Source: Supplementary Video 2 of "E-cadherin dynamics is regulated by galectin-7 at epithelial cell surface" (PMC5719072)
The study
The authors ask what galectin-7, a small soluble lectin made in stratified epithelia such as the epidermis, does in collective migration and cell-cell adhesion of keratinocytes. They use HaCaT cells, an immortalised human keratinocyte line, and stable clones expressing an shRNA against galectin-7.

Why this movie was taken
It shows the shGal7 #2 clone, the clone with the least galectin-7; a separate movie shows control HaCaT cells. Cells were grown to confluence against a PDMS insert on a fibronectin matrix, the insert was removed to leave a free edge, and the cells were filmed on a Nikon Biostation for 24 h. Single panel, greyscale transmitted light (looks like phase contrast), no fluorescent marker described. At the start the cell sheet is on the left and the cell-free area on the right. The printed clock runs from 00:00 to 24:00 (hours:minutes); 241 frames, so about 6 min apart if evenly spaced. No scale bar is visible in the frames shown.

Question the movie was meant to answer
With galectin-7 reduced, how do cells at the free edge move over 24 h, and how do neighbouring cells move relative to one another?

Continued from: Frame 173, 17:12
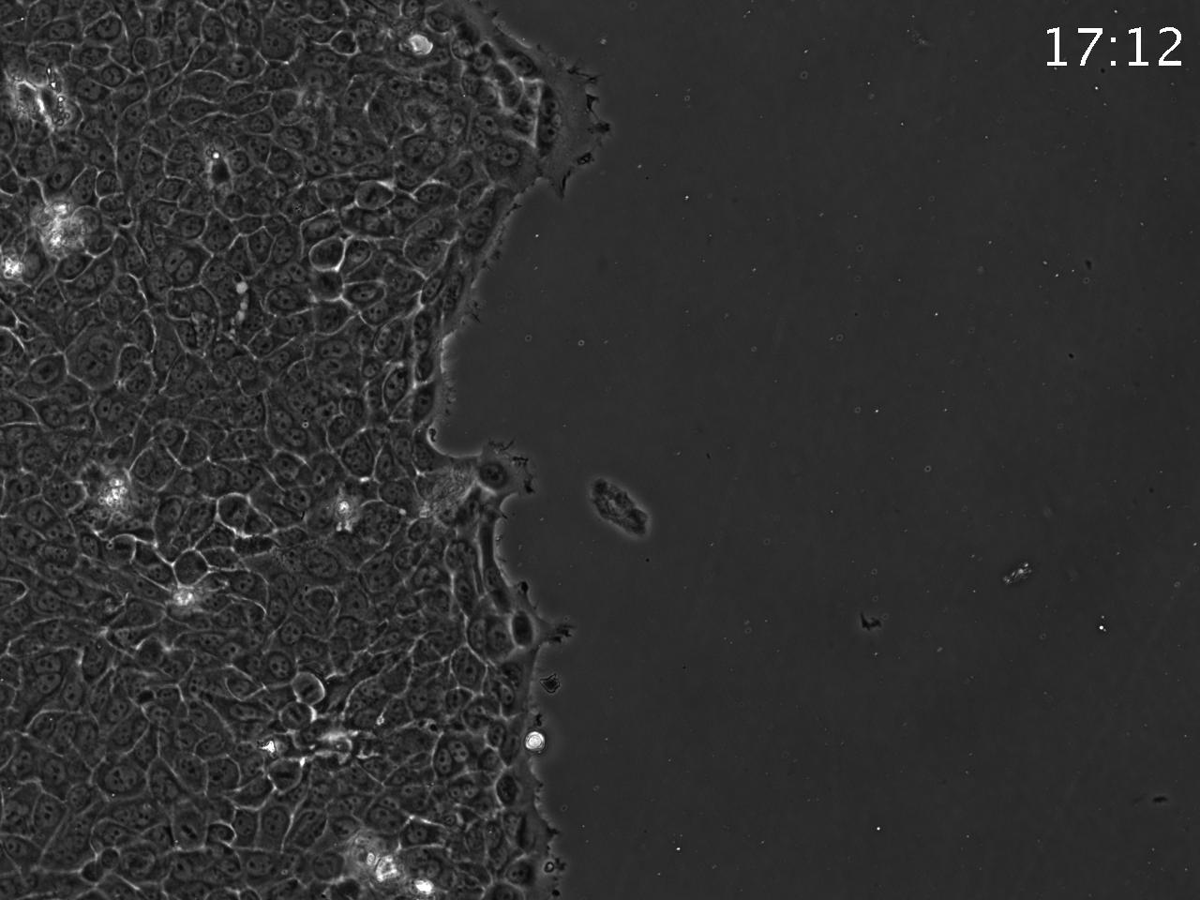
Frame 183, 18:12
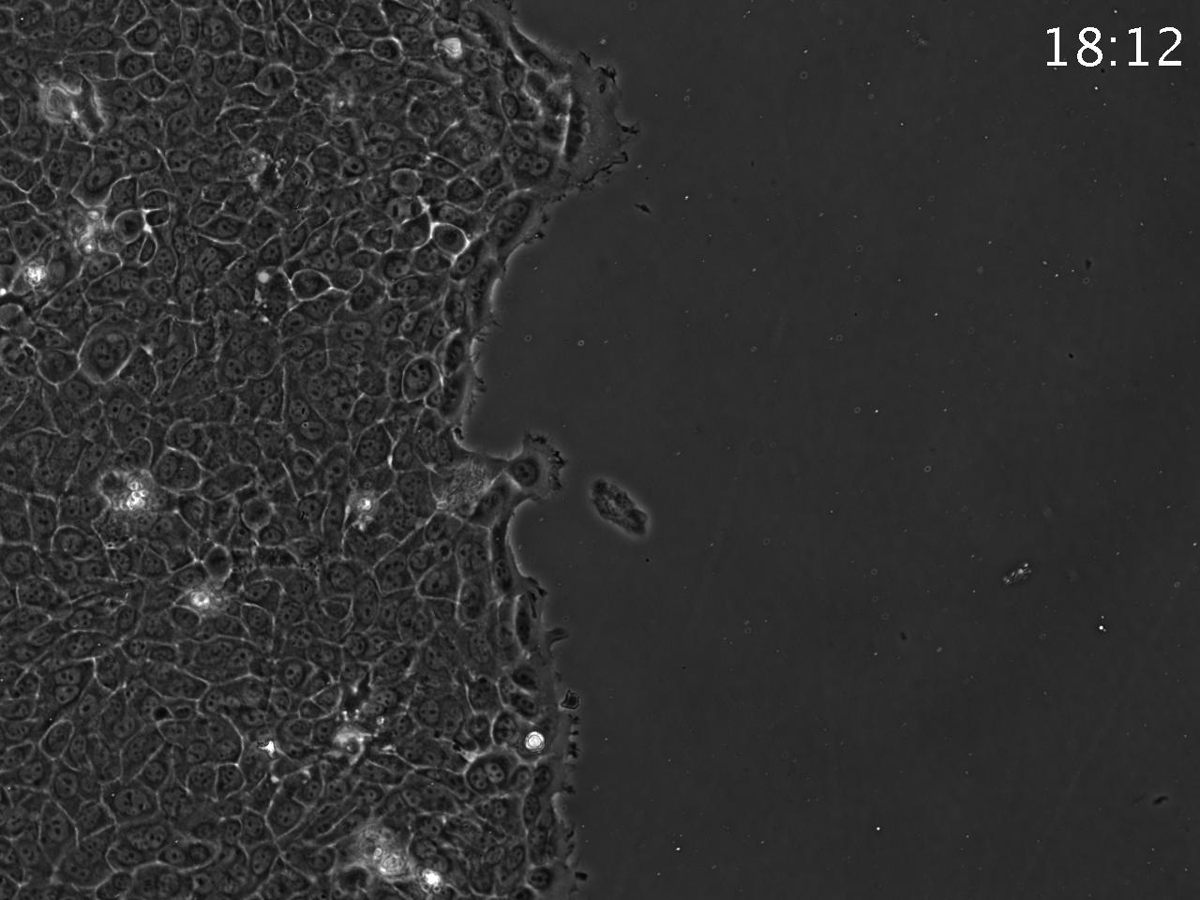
The shGal7 sheet continues its connected advance. The upper leader, smooth arc and middle leader each gain somewhat under one cell width, and the middle leader fans out a broader ragged lamellipodium. The spiky lower outgrowth gains little, and its neighbours draw level, so leading activity is shifting along the margin. Landmarks deep in the upper and middle sheet mostly follow at slightly lower speed, those near the lower end more slowly, which suggests graded coupling or weaker local traction. A bright round body at the lower margin stays fixed while edge cells pass it, so it is probably debris stuck to the substrate.

Many of the unsettled contacts prove to be divisions. Two cells deep in the lower sheet show bright midlines at 17:30–17:36, and a round cell with a dark bar beside the lower bright body cleaves at 17:54; all then flatten into the sheet. Borders behind the arc largely settle by 17:54, while one cell beside a deep landmark stays round. New patches appear nearer the arc and beside an upper deep landmark by 18:12. Contacts therefore loosen and reseal locally, largely through mitosis, without splitting the sheet.

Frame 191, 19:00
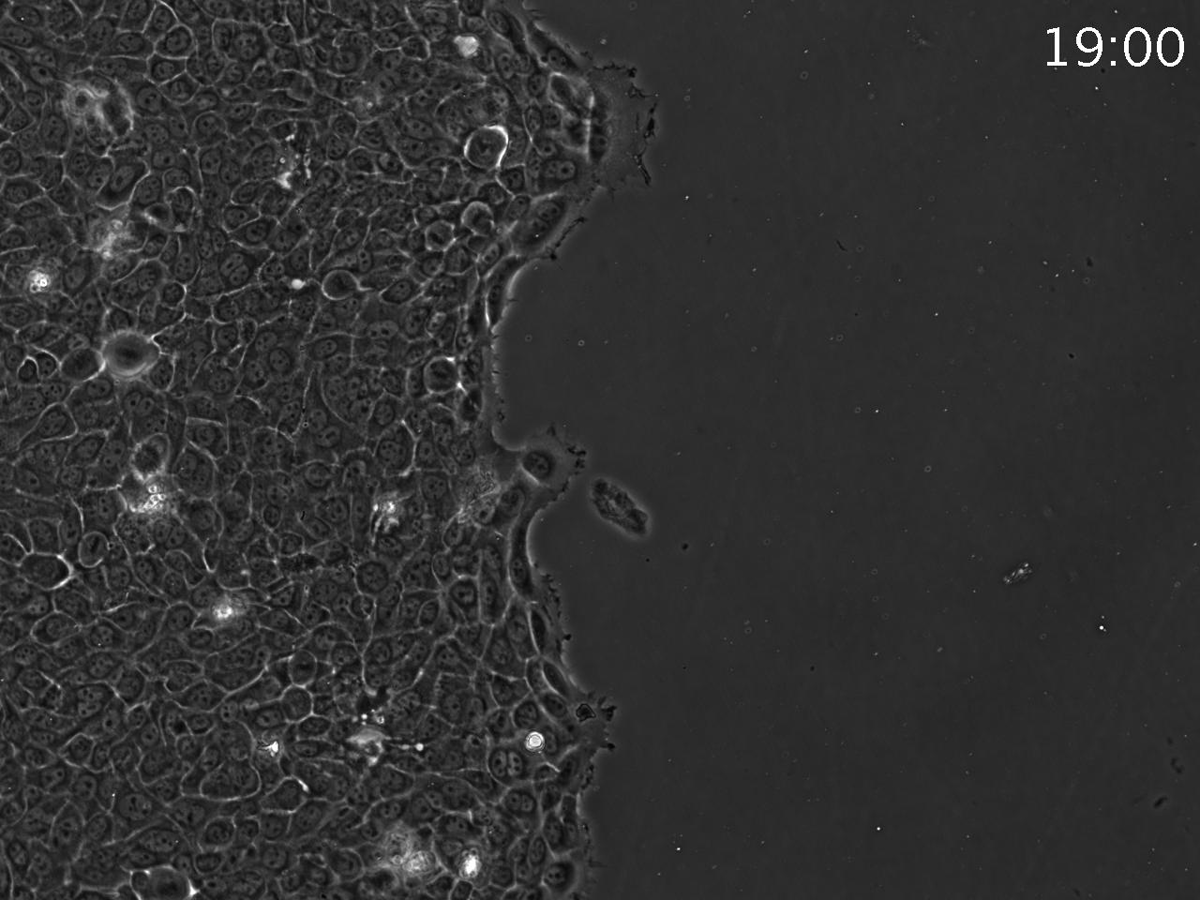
The shGal7 sheet keeps advancing as a connected body, with activity again redistributed along its edge. The upper leader gains nearly one cell width and the arc about half. The middle leader's nucleus moves less than its ragged front, so that cell is mainly extending its lamellipodium. The spiky lower outgrowth gains about one width, so its earlier stall was only a pause. Most deep landmarks follow by roughly half a width or more, one also slipping toward the lower half, while the lower bright body stays put as the sheet passes it.

Contact changes now look more like mitotic rounding than general loosening. A large flat cell deep in the sheet rounds abruptly by 18:30 and remains round, and others behind the upper leader and arc round by 18:36–18:42. Two dark round cells in the middle of the sheet show bright midlines at 18:30, then flatten, probably completing cytokinesis. Neighbours remain in contact around these cells, so remodelling is absorbed without visible gaps.

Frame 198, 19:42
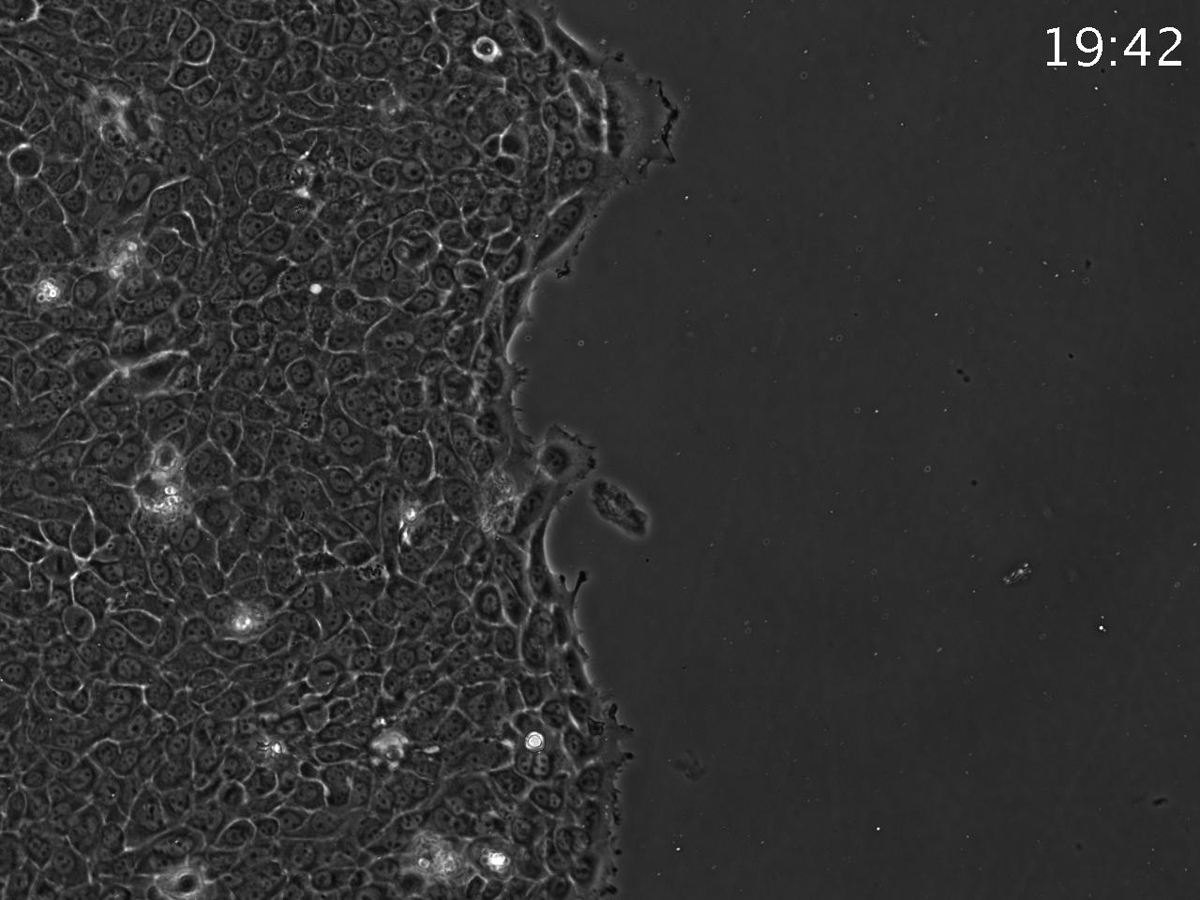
The shGal7 sheet keeps advancing as a connected body while several of its cells divide inside it. The large cell that rounded by 18:30 shows a bright crescent at 19:24, cleaves irregularly at 19:30 and lies flat at 19:42 with a bright, straight border across its place, probably between two daughters; that fits a mitosis of about an hour. A follower behind the upper leader cleaves similarly around 19:30, and a smaller one behind the arc shows a bright midline at 19:24, then flattens. Neighbours close around all three without a gap. Deep in the lower sheet, cells contract into a bright-bordered star by 19:24 that persists, so not every contact change is mitotic.

Upper leader, arc and lower edge each gain over half a cell width, the middle leader slightly less, and a slender process extends just below it. Landmarks behind the middle leader and near the lower end keep pace, whereas upper deep ones lag and slip toward the lower half. Two lower bright bodies stay put while one between them moves edgeward, so substrate attachment still clouds the reading of cell sliding.

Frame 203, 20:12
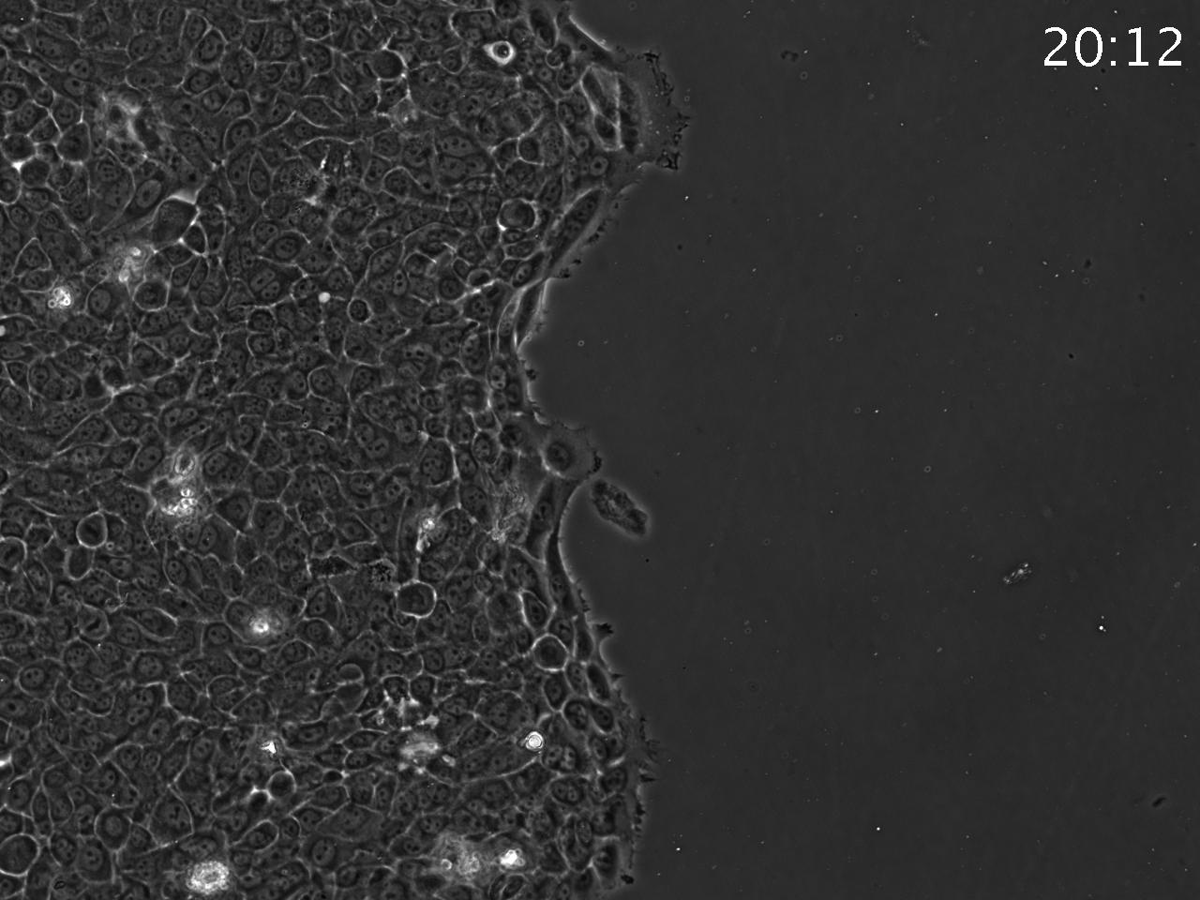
The shGal7 sheet keeps drifting as one body, now led by its lower margin, where edge cells gain over half a cell width. The upper leader and arc gain somewhat less. The middle leader's nucleus and front barely advance, and the slender process below it has gone, probably withdrawn. Most deep landmarks follow by about half a width.

Near the lower end, the mobile bright body travels about three-quarters of a cell width while those on either side stay fixed. From 19:48 cells beside it pull back, and bright strands fan across their contacts and persist. Differential drag on attached material or local contraction could explain this, so it does not prove weak adhesion.

The deep contractile star has relaxed by 20:12, so that contraction was transient after all. Several followers round within minutes: one near the lower fixed body by 19:54, others behind the middle leader and near the lower edge by 20:06. Most are probably entering mitosis. A large cell deep at the lower end, already round and refractile at 19:42, instead breaks up into a bright granular body by 20:00 without visible daughters, so it is probably dying or failing mitosis. The bright border between the presumed daughters fades as they spread, and no edge cell detaches.

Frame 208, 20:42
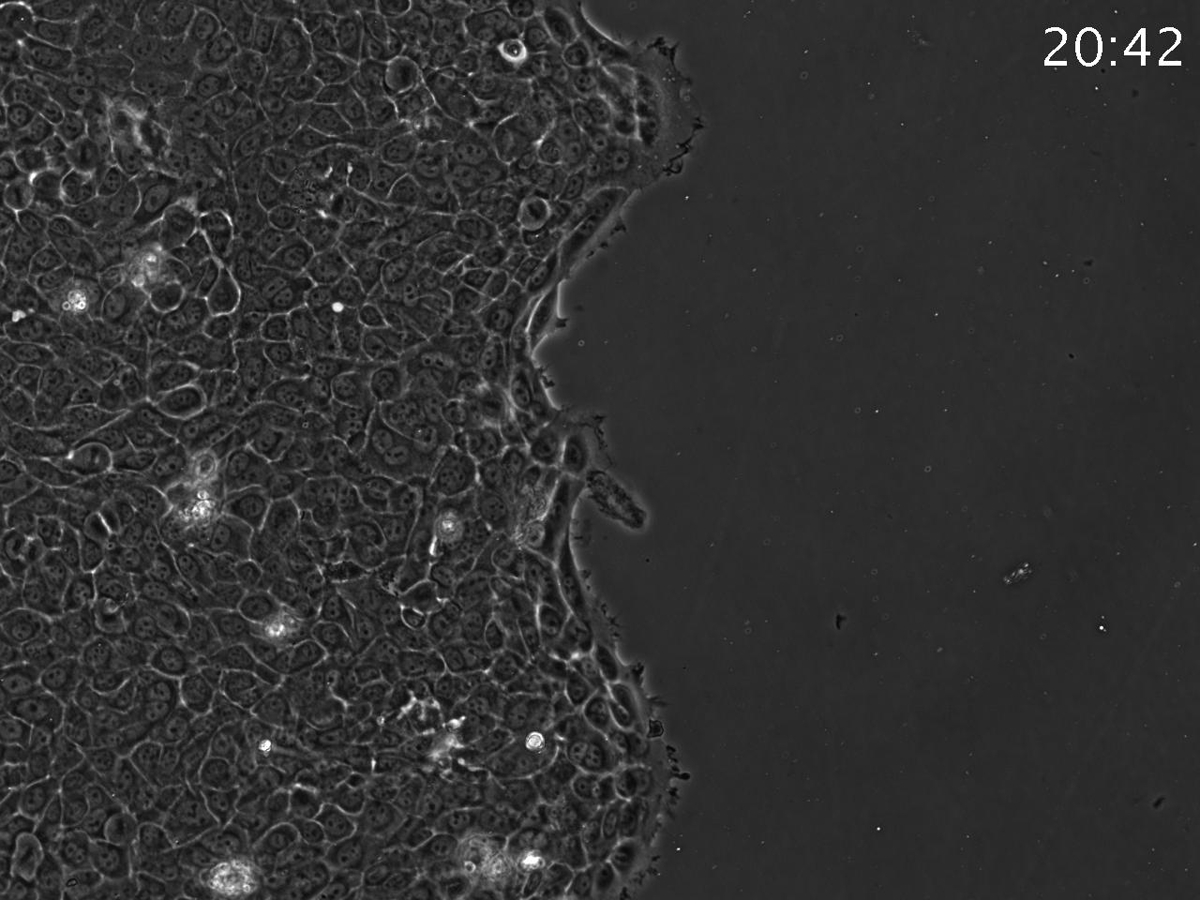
The shGal7 sheet keeps advancing as a connected body, now fastest in its lower part. Edge cells and most landmarks there gain nearly one cell width, against about half in the upper and middle sheet, while two fixed bodies still stay put. Since followers match their own stretch of edge, coupling holds locally but the sheet shears gradually along its length. The fan of bright strands travels with the mobile body, so it belongs to the moving sheet.

The middle leader reaches an elongated, granular body that has rested on the substrate ahead of the sheet since 00:00. They touch by about 20:24. The leader's lamellipodium then shrinks on the side of contact and spreads on the other, its nucleus narrows, and the body barely moves. Contact probably turns the leader away, as an obstacle can, though one encounter cannot prove it.

I overcalled mitosis: the round cell near the lower edge flattens by 20:30 without visible cleavage. The one behind the middle leader resolves from 20:24 into an unequal pair, possibly dividing. Another close behind that leader has rounded by 20:42.

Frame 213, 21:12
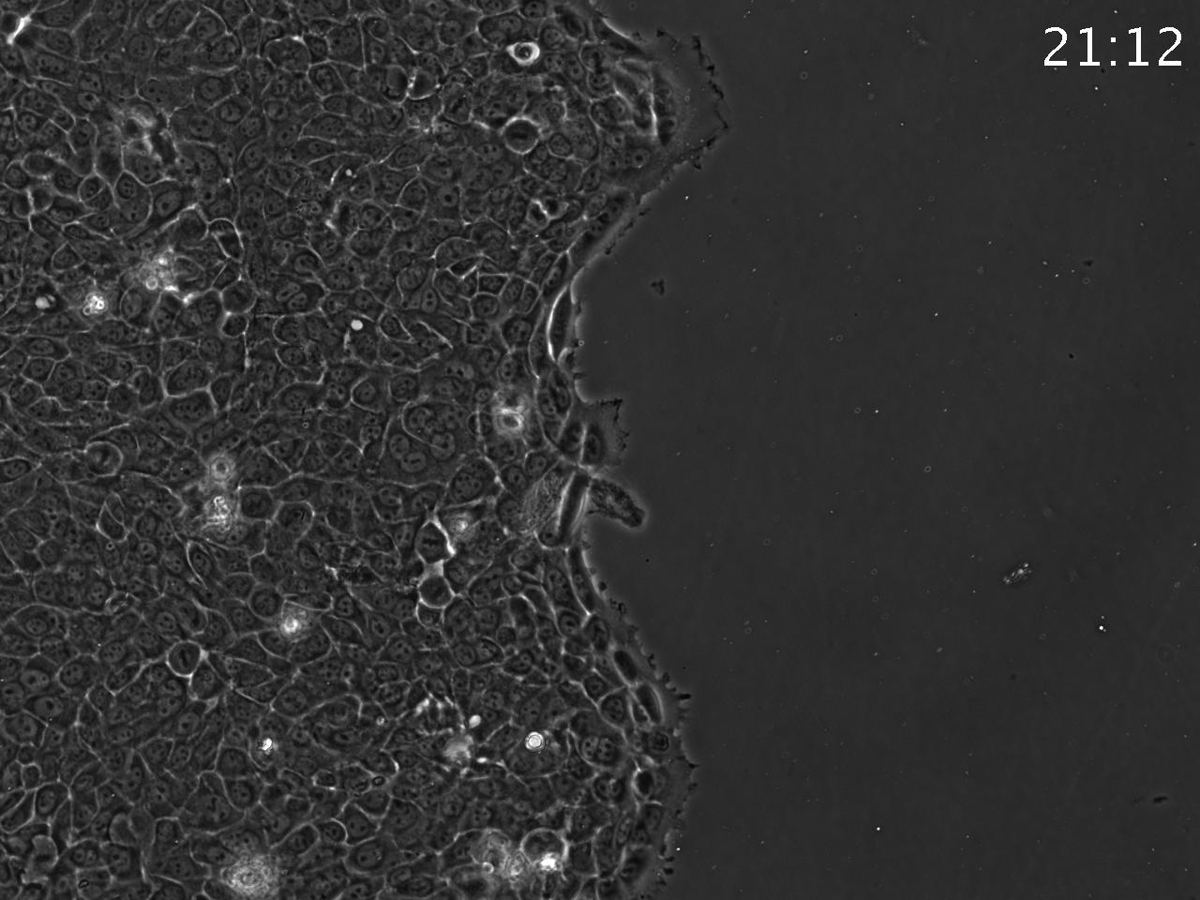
The shGal7 sheet keeps advancing as one connected body, and the speed difference along it has narrowed. Upper leader, middle leader and lower edge each gain over half a cell width, and the arc about half. The middle leader's nucleus moves forward with its front again. Most deep landmarks follow by about half a width, one also slipping toward the lower half. The two fixed bodies stay put. The granular body ahead also holds its place but bends as the edge cells press against it.

Contacts loosen in two places. Deep in the upper sheet, bright fissures open between cells by 20:54 and largely close by 21:12. Several rows behind the middle leader, an elongated cell shortens and rounds from 20:54, leaving a bright seam against its round neighbour that persists, probably local retraction or early mitosis.

A round cell behind the arc is cleft by 21:12, probably dividing. The cell just behind the middle leader that was round at 20:42 shows a bright midline at 21:00 and two refractile halves by 21:06; division is likely, although both halves are still raised and extrusion is not excluded.

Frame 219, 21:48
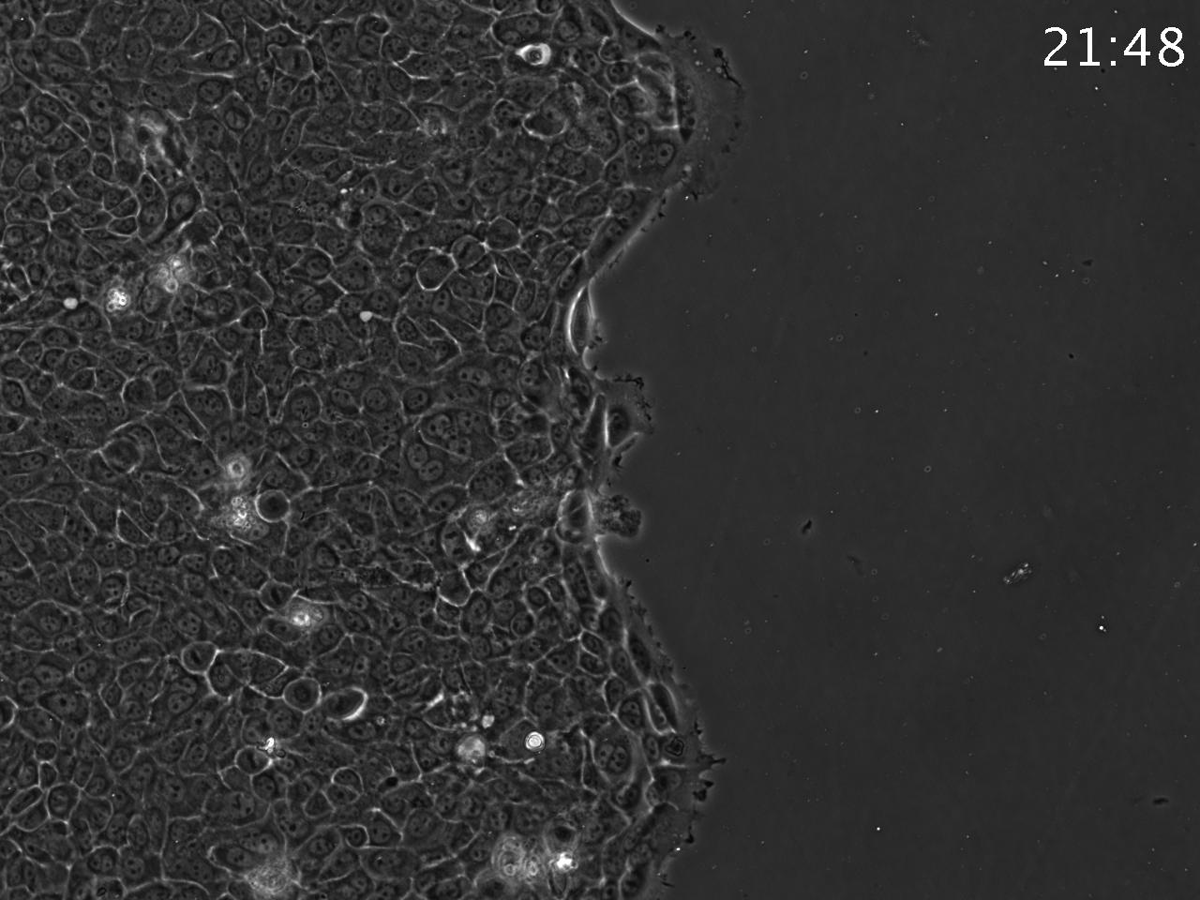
The shGal7 sheet keeps advancing as one connected body. Upper leader, arc, middle leader and lower margin each gain roughly half a cell width or slightly more, and lower edge cells grow new ragged protrusions. The middle leader's nucleus again follows its front. Most deep landmarks move edgeward by a third to two-thirds of a width, while the bright body near the lower margin stays fixed, so coupling remains broad but not rigid. The granular body ahead shortens into a compact mass as its far end holds and the margin closes in, probably compressed, though active contraction is possible.

The bright, split-looking cell behind the middle leader flattens by 21:36–21:42, favouring division over extrusion. The persistent seam nearby shrinks to a small remnant, so that contact largely reseals. A cell beside a deep landmark rounds by 21:36, probably entering mitosis. In the lower sheet, several neighbours are now rounded with bright borders, one holding a bright crescent since about 21:24; division or local retraction could explain this.

